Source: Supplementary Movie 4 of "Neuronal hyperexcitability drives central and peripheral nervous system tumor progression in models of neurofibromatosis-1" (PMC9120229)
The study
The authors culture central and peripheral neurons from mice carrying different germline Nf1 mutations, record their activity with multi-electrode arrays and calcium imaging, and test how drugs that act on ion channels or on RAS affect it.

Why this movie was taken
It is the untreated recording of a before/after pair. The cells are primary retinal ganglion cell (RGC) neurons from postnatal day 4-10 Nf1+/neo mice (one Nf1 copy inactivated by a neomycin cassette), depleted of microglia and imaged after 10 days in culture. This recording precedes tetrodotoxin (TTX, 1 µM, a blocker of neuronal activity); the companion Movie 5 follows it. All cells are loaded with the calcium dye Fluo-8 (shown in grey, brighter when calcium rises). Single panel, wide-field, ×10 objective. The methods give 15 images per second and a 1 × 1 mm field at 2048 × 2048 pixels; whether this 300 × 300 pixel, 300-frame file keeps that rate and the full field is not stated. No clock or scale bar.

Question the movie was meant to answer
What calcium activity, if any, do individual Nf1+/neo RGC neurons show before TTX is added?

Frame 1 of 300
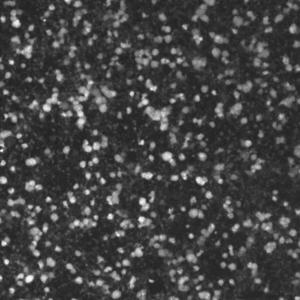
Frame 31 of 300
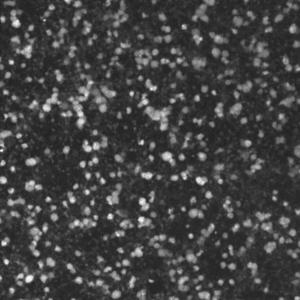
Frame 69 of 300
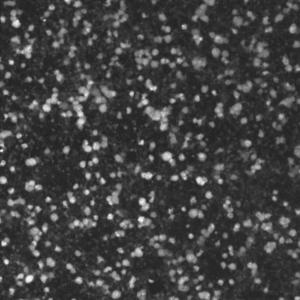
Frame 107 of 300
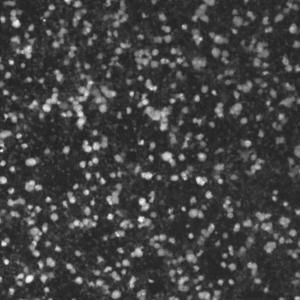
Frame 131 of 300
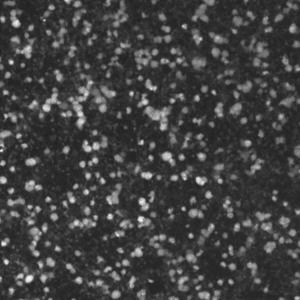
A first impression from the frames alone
A sparse, fixed subset of RGC-culture somata bursts together with almost no lag and does not recruit its neighbours. The frame-by-frame notes record the same eighteen somata in all eight shared bursts, with half-rises within a frame or two and no consistent direction of spread. Neighbours, including touching cells in clumps, stay flat. Known biology: RGCs mainly project out of the retina, and early retinal activity travels as waves through amacrine or bipolar circuitry. An all-or-none subset firing almost simultaneously therefore suggests a specific connected class, not local spread. Inference: the members may share chemical synapses (including autaptic or recurrent RGC synapses formed in the dish), or one or a few hub neurons may drive the rest. A surviving non-RGC type, such as starburst amacrine cells, could be the members or the driver. The contact sheets are too coarse to show the transients, so this rests on the earlier notes.

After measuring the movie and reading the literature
Scattered retinal cells in a dish fire together
In one dish of mouse retinal cells, the same eighteen scattered, mostly dim cells (plus one weak follower) light up together in all eight bursts while hundreds of others do not join; a sodium-channel blocker nearly stops it, and a smaller group does the same in the one normal culture checked.

What cannot be tested here comes first: no synaptic blocker, no label for cell type, no fast recording and no second untreated recording. What follows is about who fires with whom, not how.

The first reader was right about the movie. Eighteen of eighteen scattered cells brighten in eight of eight bursts, by 12-34% on average; a nineteenth follows weakly. Their traces are nearly interchangeable (median pairwise r 0.98). Of 477 soma positions, no non-member, neighbours included, changes by more than 2.7% at bursts. Some non-members have slow or isolated activity of their own, so 'not recruited' is safer than 'silent'. Drift and lamp changes do not explain the bursts.

I first missed them: a detector tuned to bright cells called the movie almost silent. Members are mostly dim, at the 23rd percentile of silent cells, a bias also in Movies 1 and 6 but not 8. Bright silent cells may be other retinal types or unhealthy, so their silence is weak evidence for selective wiring.

In the same field under tetrodotoxin, fluctuations fall roughly 5- to 20-fold, yet three cells, apparently members, still share small transients. The bursts mainly need sodium spikes, but the block is not complete. The mutation is not required: the one wild-type movie has an eleven-cell group. All four other untreated movies have synchronous groups, but in Movie 6 only of four cells, and Movies 2, 6 and 8 hold several. One single ensemble is particular to some fields.

All 126 measurable half-rises fall within a frame, without direction. Fig. 2L suggests about 0.6 s per frame (inference), so 'almost no lag' means within about a second: too fast for a slow tissue wave, too slow to find a leader. A small cell order is reproducible, and may be rise time or a hub.

The best account is an ordinary, mainly spike-dependent network burst. The Methods describe dissociated retina depleted of microglia, with no RGC-selection step, so amacrine neurons may take part.

The paper draws aligned population events in array rasters but, in passages searched, discusses only rates. I did not open the Supplementary Fig. 2 image. Cells in one burst group are not independent samples; Fig. 2L's repeated rates would fit that (inference). Synchronized calcium groups are known in dissociated human cortical cultures: a new case of a known kind. Antiphase dimming of six cells did not replicate.

Deciding tests: RBPMS and ChAT staining of imaged cells, synaptic and gap-junction blockers, and the original 15 Hz data.

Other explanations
1. Lamp, stage, codec or display artefact (<1%): drift <0.45 px; background changes about 1% or less with mixed sign, versus 12-34% in members; strongly reduced in the same field under TTX.
2. Slow local spread (retinal wave, glial wave, diffusing transmitter) (about 3%): against it, no planar direction, sub-frame lags over most of the field, neighbours flat. Wave speeds are established knowledge; frame time and field size are inferred.
3. One or a few hub neurons drive the rest (about 25%, compatible with the main account): for it, a stable order with (18,101) earliest; against, the order may be rise time. Untested.
4. Gap junctions (about 12%): members are scattered, median nearest neighbour 41.5 px, about 140 um if the 1 mm field is kept; the residual three-cell group under TTX is mildly for it. Untested.
5. Amacrine (e.g. starburst) neurons as members or driver (about 30%, compatible): no RGC-selection step described; no label. Untested.
6. Light-evoked firing (about 2%): no matching illumination step; independent rhythms coexist in one field of Movie 6.
7. Many low-amplitude participants (reader's refutation): not found; one intermediate cell at 8%, all other soma maxima at or below 2.7%. Participants below about 1% cannot be excluded.

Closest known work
Nearest opened: PMC6739638: dissociated human cerebral-organoid neurons show synchronized calcium bursts, small synchronized groups at early stages, and synchronized and non-synchronized clusters, glutamate-receptor dependent. Same kind of event. Left as new: a sparse all-bursts group in dissociated postnatal mouse retina, its dim-cell bias and reproducible sub-frame order; glutamate dependence untested here.
PMC9120229 (opened, source): same cultures and TTX effect, aligned array events drawn; no calcium synchrony, membership or lags in passages searched.
PMC5549760 (opened): network bursts start in local recurrent communities in dissociated cultures; electrical recording, propagating bursts.
PMC2774513 (opened): RGC calcium transients in explants, not dissociated networks.
PMC4815764, PMC6214252, PMC7721191: not opened, abstracts only.
Recalled, untested: purified RGCs form synapses, including autapses, in culture. The literature searches found no paper on this exact case.

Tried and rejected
Brightness-based soma detection: false 'almost silent' result, corrected by pixel seed maps. 29 antiphase spots: not trusted, one shifted null reached 21; stricter test leaves 6 in Movie 4 (nulls 0-3), while Movies 1, 6 and 8 do not exceed their nulls (2, 0 and 5 dips; null maxima 15, 0 and 6). Planar propagation: rejected. Lag explained by amplitude: r -0.21, not supported. 'Abolished by TTX': narrowed to strongly reduced, because a three-cell group remains. Baseline change under TTX: not interpretable, some cells moved or changed. 15 images/s for this file: rejected by the paper's event rates.

